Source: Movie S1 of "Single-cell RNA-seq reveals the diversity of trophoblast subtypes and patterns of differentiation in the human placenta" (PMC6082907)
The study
The authors sequenced single cells from first- and second-trimester human placentas to classify them, and tested selected genes with staining and cell culture experiments. Syncytin-2 is a membrane protein known as a mediator of cell-cell fusion in mammals.

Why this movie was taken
It is a test of Syncytin-2 in human 293T cells, a line that does not normally fuse. Two populations were transfected with Syncytin-2, one together with EGFP (green) and the other with mCherry (red), then mixed and filmed live. Both colours are expressed fluorescent proteins that mark the cytoplasm and show which population a cell came from; they do not report Syncytin-2 level or location. Single two-colour panel, inverted microscope, 20x objective, 37 °C, 5% CO2. The methods give one image every 40 s; many frames in the file are duplicates. A clock at the top edge is cut off and cannot be read reliably. No scale is given.

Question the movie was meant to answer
Is Syncytin-2 enough to make 293T cells fuse, and what happens to the two cytoplasmic labels over time?

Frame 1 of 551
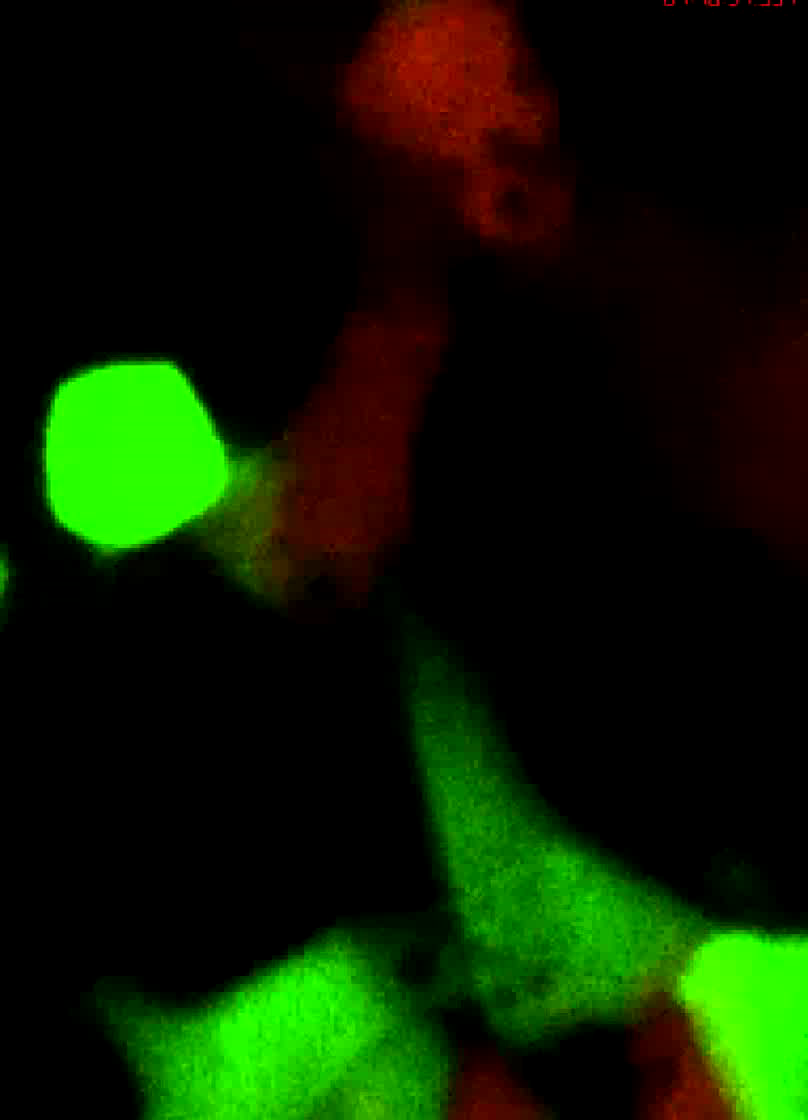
These 293T cells have been given a fusion machine they normally lack. Syncytin-2 is a captured retroviral envelope protein. In the placenta, it helps trophoblasts merge into the multinucleated syncytiotrophoblast that lines the maternal blood space. From other work, its surface subunit binds the receptor MFSD2A on a neighbouring cell, and its transmembrane subunit then refolds to pull the two membranes together. Here both populations carry Syncytin-2, so either partner could drive fusion if its neighbour has receptor. EGFP and mCherry are small soluble proteins that cannot cross intact membranes but should spread through an open fusion pore within minutes, so their mixing reports cytoplasmic continuity.

At the start, most cells still hold a single label, so their cytoplasms are separate. An elongated mCherry cell touches a rounded, very bright EGFP cell, yet its body shows little EGFP; a wide pore would probably have flooded it. Both signals appear in the narrow contact zone, which could be overlapping cell edges or an early fusion, and one frame cannot decide. Below, a spread EGFP cell reaches a tapering process toward the same mCherry cell, bringing their membranes close, and EGFP and mCherry cells also abut at the lower cluster. Contact, the precondition for fusion, is therefore in place or nearly so.

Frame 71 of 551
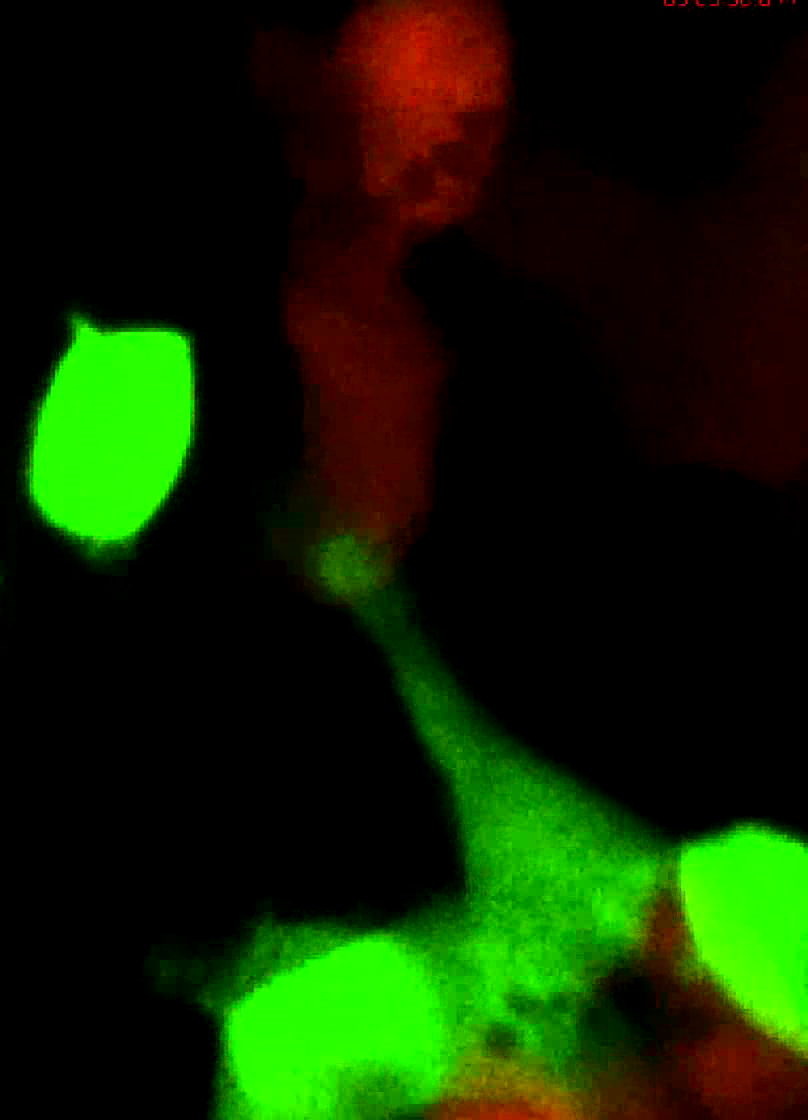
Contact between these 293T cells is being remade, but their cytoplasms still appear separate. The rounded EGFP cell let go of the elongated mCherry cell early in the interval and now stands apart, leaving the mCherry body without obvious EGFP. This weakens the early-fusion reading of their contact zone, which was more likely overlap or transient adhesion.

As it let go, a small round EGFP-positive knob stayed behind on the mCherry cell's lower end. The knob was there before the spread EGFP cell's process arrived, so it is probably a fragment pulled off the departing cell rather than the process tip. The process has since reached the same spot and kept contact as it narrowed. EGFP stays confined to the knob and process, and mCherry does not visibly enter the process, so lasting contact has not yet opened a detectable pore. Syncytin-2 may still need to engage receptor and refold in sufficient numbers.

In the lower cluster, an EGFP cell has rounded up beside the spread cell; fusion between same-label cells would be hard to see.

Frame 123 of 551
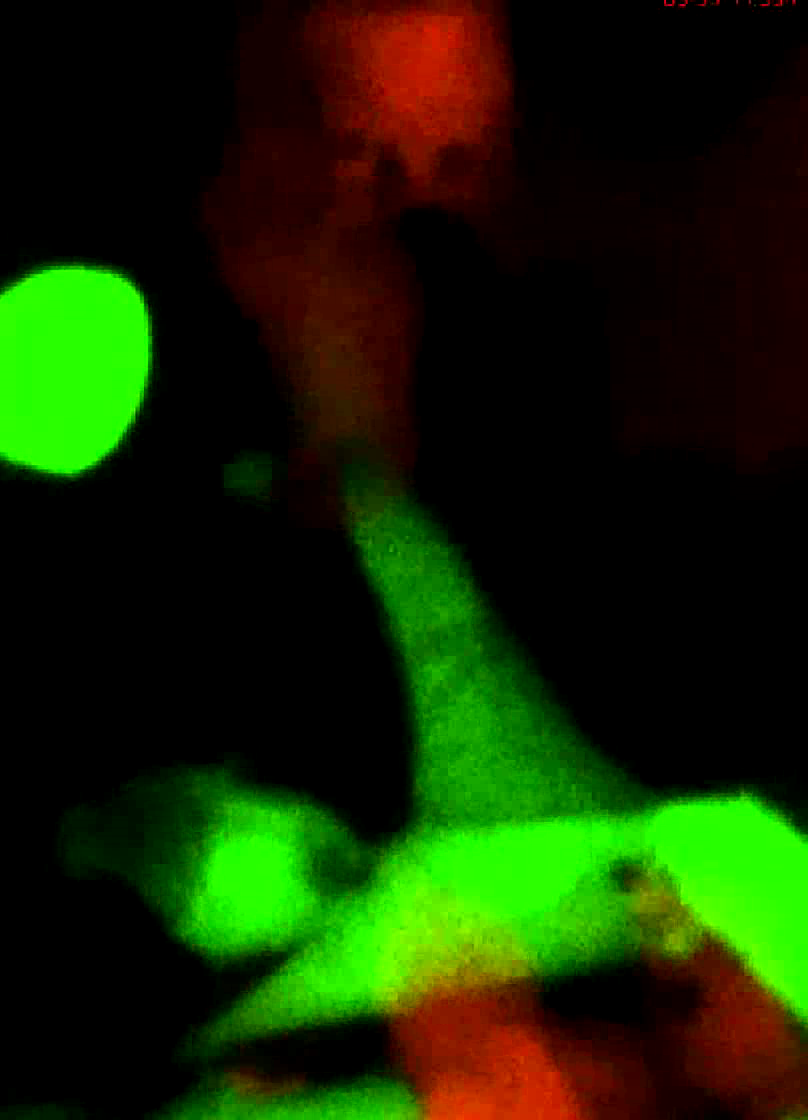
These cells are still exploring and remaking contacts, with no clear mixing of the two labels yet. The EGFP process has broadened and stays pressed to the lower mCherry cell, giving Syncytin-2 more membrane on which to meet its receptor. The small EGFP knob has left the junction and now lies free, which supports its being a cell fragment.

The lower mCherry body has gained a faint EGFP tint. This could be a first leak through a small pore, but the process sliding over or under it would look the same, and no mCherry is evident in the process.

In the lower cluster, two dimmer EGFP areas flanking the rounded cell brightened. One became a distinct cell; the other now lies with the rounded cell in one elongated body, with no clear border between their bright centres. Same-label fusion could do this, but so could cells drawing in and overlapping, and the rounded cell is too bright to show modest EGFP loss. Both labels coincide where an mCherry cell meets this body, yet the mCherry cell stays largely EGFP-free beyond that zone, which favours overlap. The body also keeps a sharp EGFP step against the dimmer process cell, suggesting those cytoplasms remain separate.

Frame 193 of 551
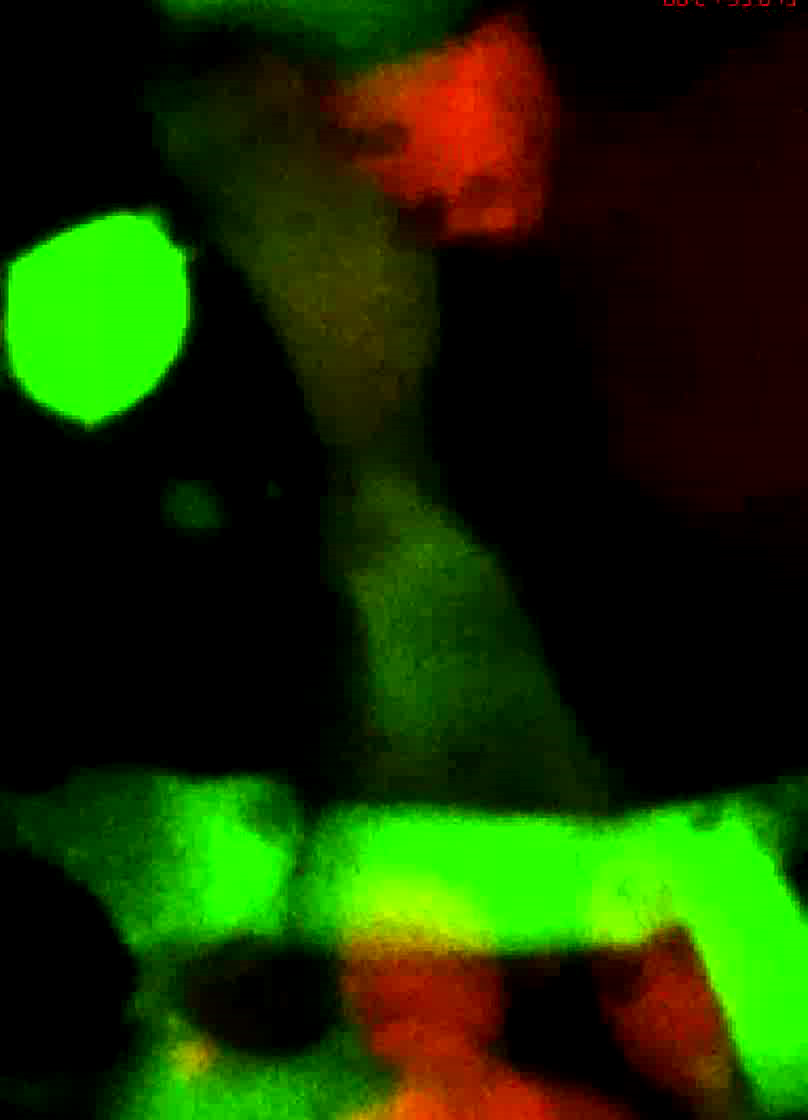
The elongated mCherry cell and the EGFP process cell have now fused. Just beforehand, the process extended as a thin strip along the mCherry cell's edge while the body beyond stayed mCherry-only, so the earlier tint was probably overlap. Then, at about frame 161, EGFP rose in the mCherry cell's far cytoplasm within two or three frames, roughly a minute or two if distinct images are 40 s apart. The process cell dimmed and gained mCherry at the same time. Overlap cannot explain this reciprocal gain and loss; an open pore can. Syncytin-2 probably drove it, though its refolding is not visible here.

A rounded core in each cell lagged behind: one stayed mCherry-rich and the other EGFP-rich for about 20 frames or more. These are probably the nuclei, exchanging more slowly through nuclear pores, which let proteins below roughly 40-60 kDa diffuse through (PMC9437005). EGFP still predominates in the process cell, and the narrow neck probably limits diffusion too.

The bright mCherry cell above stayed separate. The rounded EGFP cell put out a small protrusion nearby and is too bright to show a small loss, but the process cell's dimming is enough to account for the EGFP gained. The bright lower EGFP body still ends sharply at the process cell.

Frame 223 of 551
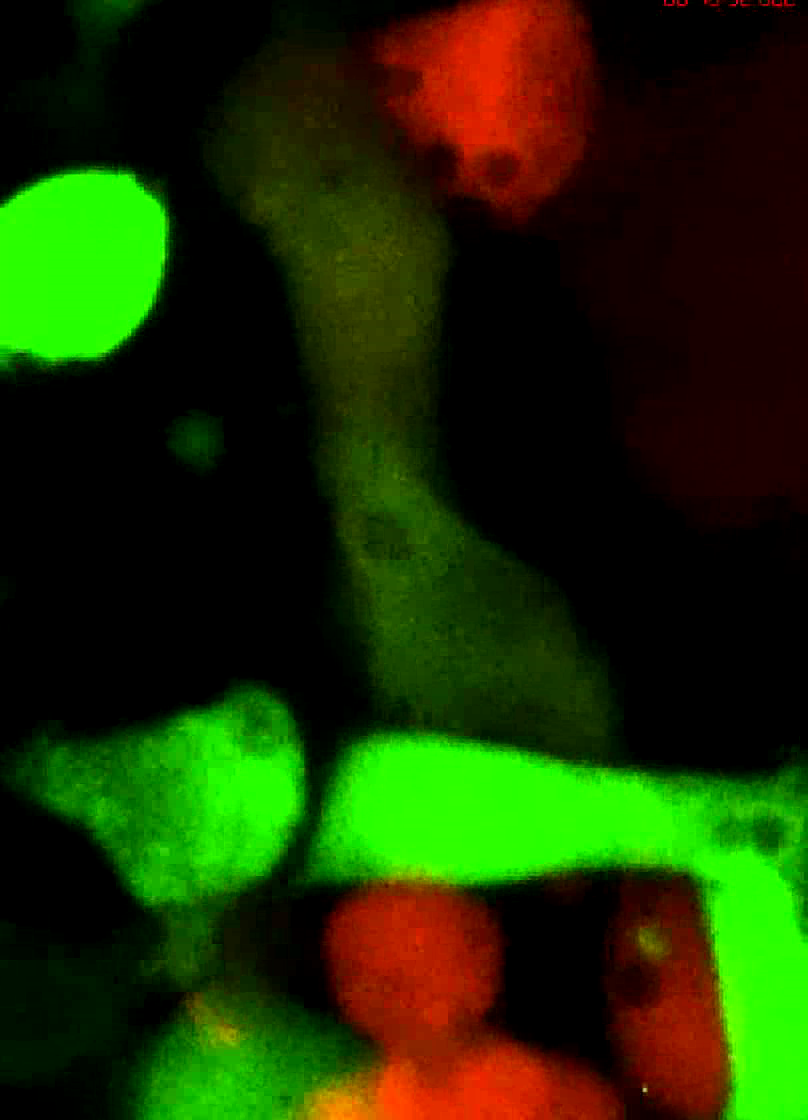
The fused pair is now becoming one cell. EGFP and mCherry keep evening out across it: the former process cell has lost part of its EGFP excess and taken on mCherry, while the former mCherry body has gained EGFP. A clear bias remains, with an EGFP-to-mCherry ratio more than twice as high at the process-cell end. The neck has broadened gradually into a continuous column, which supports the idea that its narrowness slowed mixing. The fusion opening has probably expanded, with the cytoskeleton reshaping around the shared cytoplasm, although the membrane edges cannot be resolved. A round spot near the neck excludes both labels and is probably a vacuole, since both proteins normally enter nuclei.

In the lower cluster, the zone where both labels coincided shrank steadily as the bright EGFP body and the rounded mCherry cell slid apart. The mCherry cell emerged without obvious EGFP, which strengthens the overlap reading. The right-hand mCherry cell emerged with only a compact EGFP spot that does not spread, perhaps an engulfed or adhering fragment rather than an open pore. The bright EGFP body still borders the fused cell sharply, and the upper mCherry neighbour remains separate. Contact alone, even with Syncytin-2 supplied to both populations, has thus not guaranteed fusion so far.

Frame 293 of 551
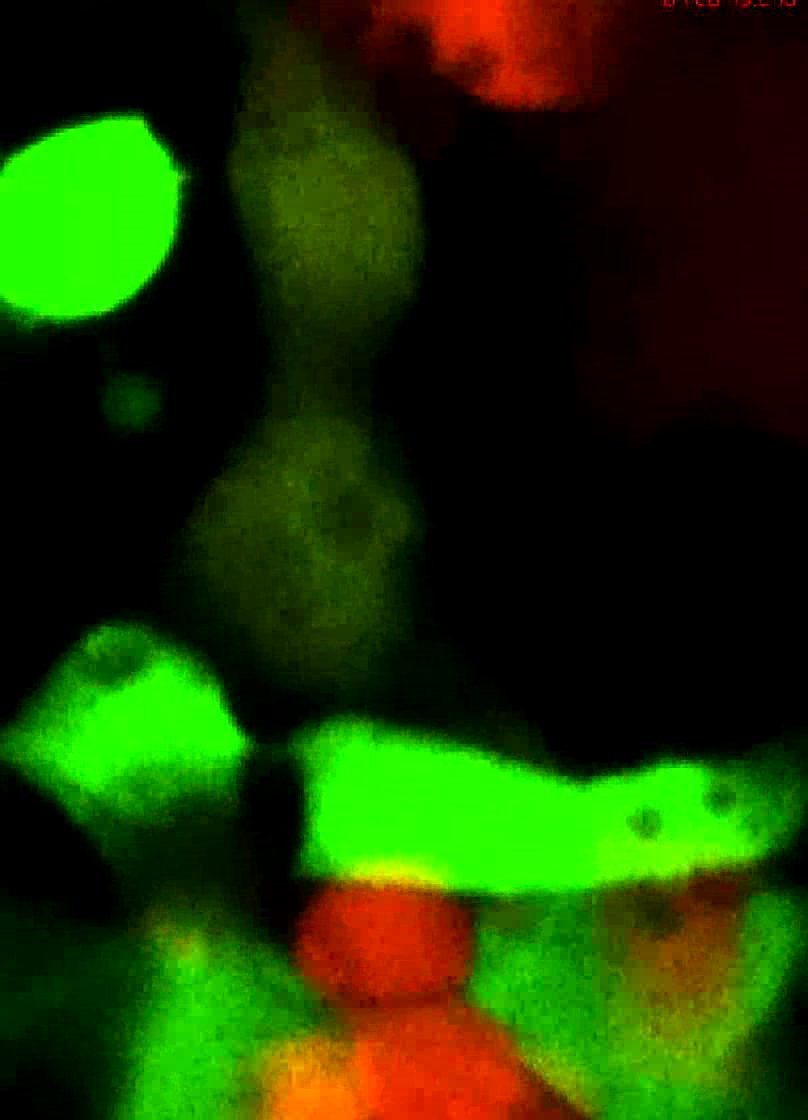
A second cytoplasmic exchange has probably begun in the lower cluster. At about frames 239 to 242, EGFP appeared in the formerly dark space between the two mCherry cells, and the bright EGFP arm flanking the right-hand mCherry cell visibly dimmed within a few frames. The space first held a rounded, darker centre, which filled over about 20 frames. This fits EGFP flooding an unlabelled cell and entering its nucleus more slowly through nuclear pores. The arm and the new area then approached the same EGFP level and came to look like one cell, which favours fusion over the arm spreading thinly beneath its neighbours. The horizontal EGFP body kept a sharp brightness step, so it is probably separate.

The right-hand mCherry cell gained an EGFP tint, but mCherry has not clearly spread into the new EGFP area, so overlap remains likely there.

The earlier fused cell now has a similar label ratio throughout, so mixing is close to complete. It withdrew from the bright EGFP body and rounded into two lobes joined by a narrower waist. Cortical contraction probably reshaped it; the waist shows that fusion has not yet produced a stable, compact cell.

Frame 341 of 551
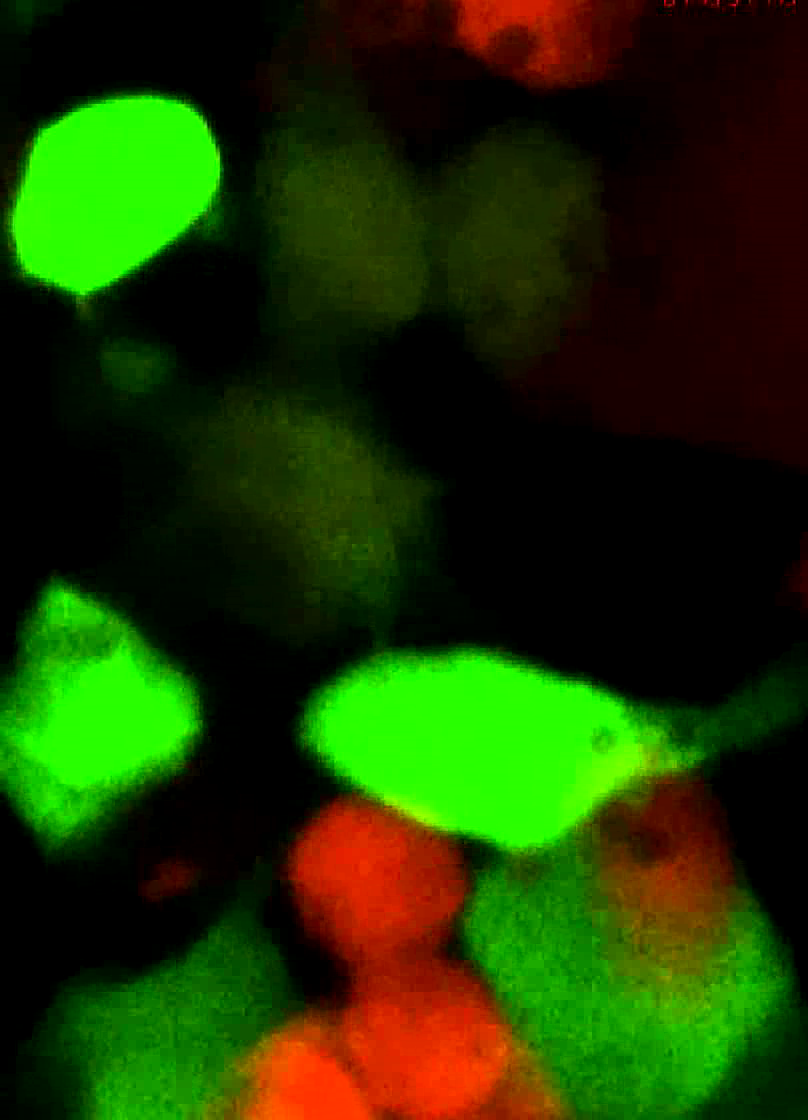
The fused cell has probably recruited a third, unlabelled neighbour. A body beside its upper lobe, previously dark, first appeared faintly as that lobe leaned toward it and touched it with a thin extension. Over the following frames it brightened with EGFP and mCherry together, in about the fused cell's ratio, while the upper lobe dimmed. Mixed cytoplasm draining into an existing cell explains this best; a new lobe pushed out by the fused cell is possible, but the body brightened more than it grew outward. An unlabelled cell would need only receptor, since its partner can supply Syncytin-2. The narrow gap between them and the fading waist to the lower lobe show that the lobes have not merged into one compact mass.

In the lower cluster, the newly EGFP-filled cell kept its broad, even signal, supporting the earlier exchange. The right-hand mCherry cell still has not equalized with it, so overlap remains likely. The bright EGFP body contracted, drawing its side arm into a thin tail. Its neighbours show no new EGFP gain, so it appears unfused, although it is too bright to reveal a modest loss.

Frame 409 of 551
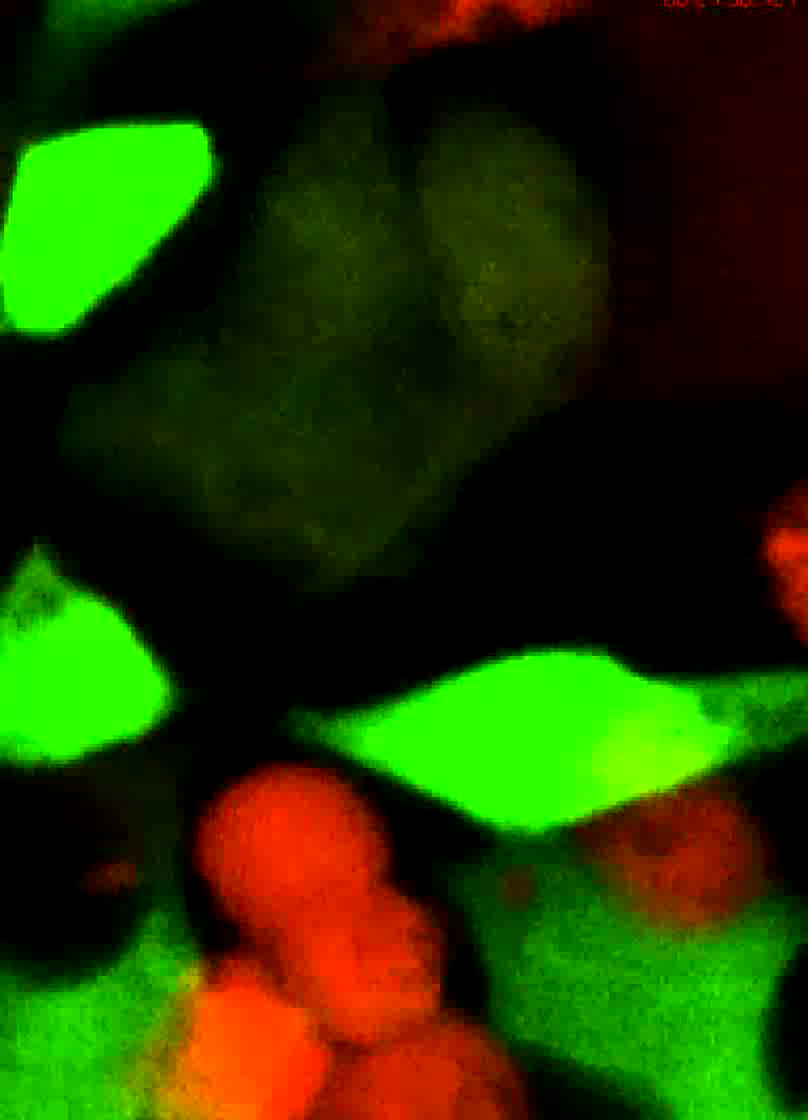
The fused cell is spreading into a broad, multi-lobed sheet, the start of a syncytium-like layout. Its lower lobe flattened and reached sideways first; the waist then filled in, and later the third body extended down to meet the sheet at its base. All parts keep nearly the same EGFP-to-mCherry ratio, supporting a shared cytoplasm, while the signal dims as the sheet widens. Thinning and re-adhesion after the earlier rounding probably explain this, though another unlabelled cell could have joined. The dark seam beside the third body persists, so the bodies are still incompletely merged. The small EGFP fragment was covered by the sheet and faded into it; whether it fused or was merely overlain is unclear.

In the lower cluster, the right-hand mCherry cell rounded up and drew back from the EGFP-filled cell, both largely keeping their own label, which strengthens overlap. It overlaps the bright EGFP body more as that body stretches into a spindle, yet its exposed part gains no EGFP, so these two also appear unfused; the spindle itself is too bright to show modest loss. The mCherry cells pressed together, where same-label fusion would be invisible.

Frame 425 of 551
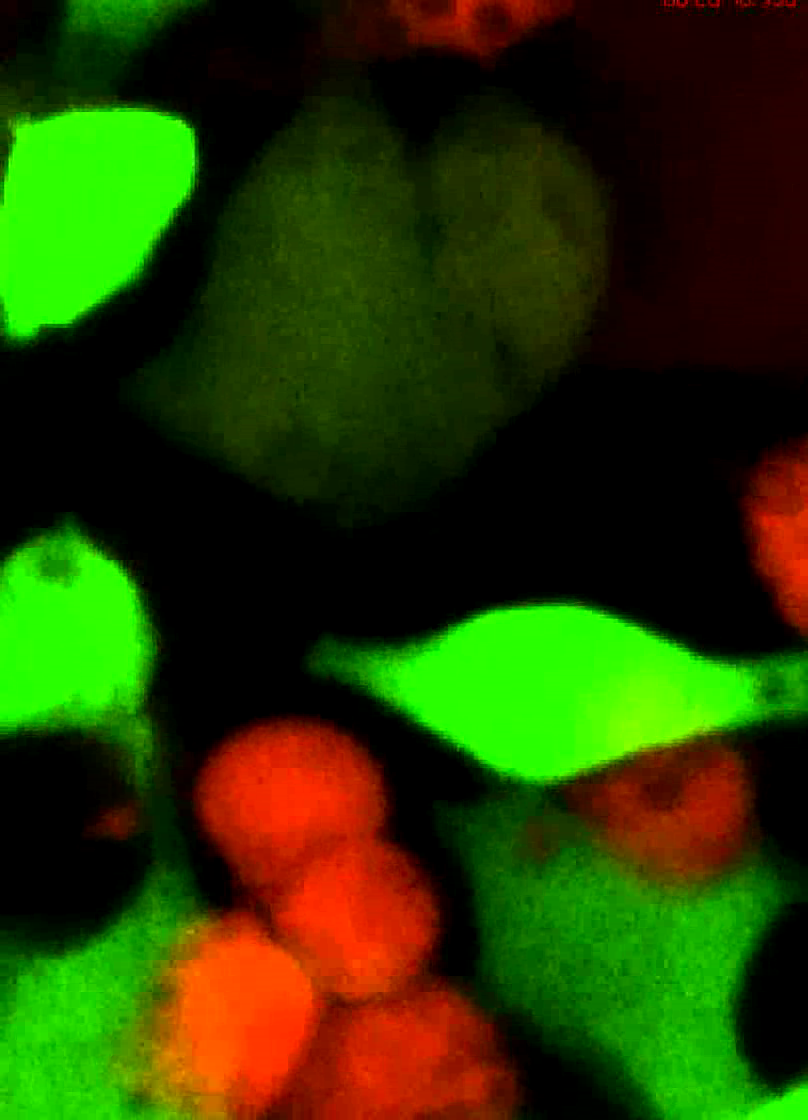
The fused cell is tightening up again after its spread. Its thin sideways edge and its base drew in, and the main body widened upward and grew brighter in both labels, as expected if the same cytoplasm is gathered into a thicker layer. The third body brightened briefly, then returned to about its starting level, so the main body now exceeds it in EGFP. A passing thickening of the third body could explain this, or cytoplasm moving through their joined base. The seam persists above as a notch but is hard to follow lower down, so the bodies have probably merged at the base while keeping separate upper lobes.

No new fusion is evident in the lower cluster. The right-hand mCherry cell and the bright EGFP spindle still coincide only where they overlap, and neither equalizes. A thin EGFP strand beside a dark, rounded space has brightened between the lower-left EGFP cell and the spread EGFP cell beneath it. This is probably a process or retraction fibre; the two bodies keep different EGFP levels, which argues against a wide opening.

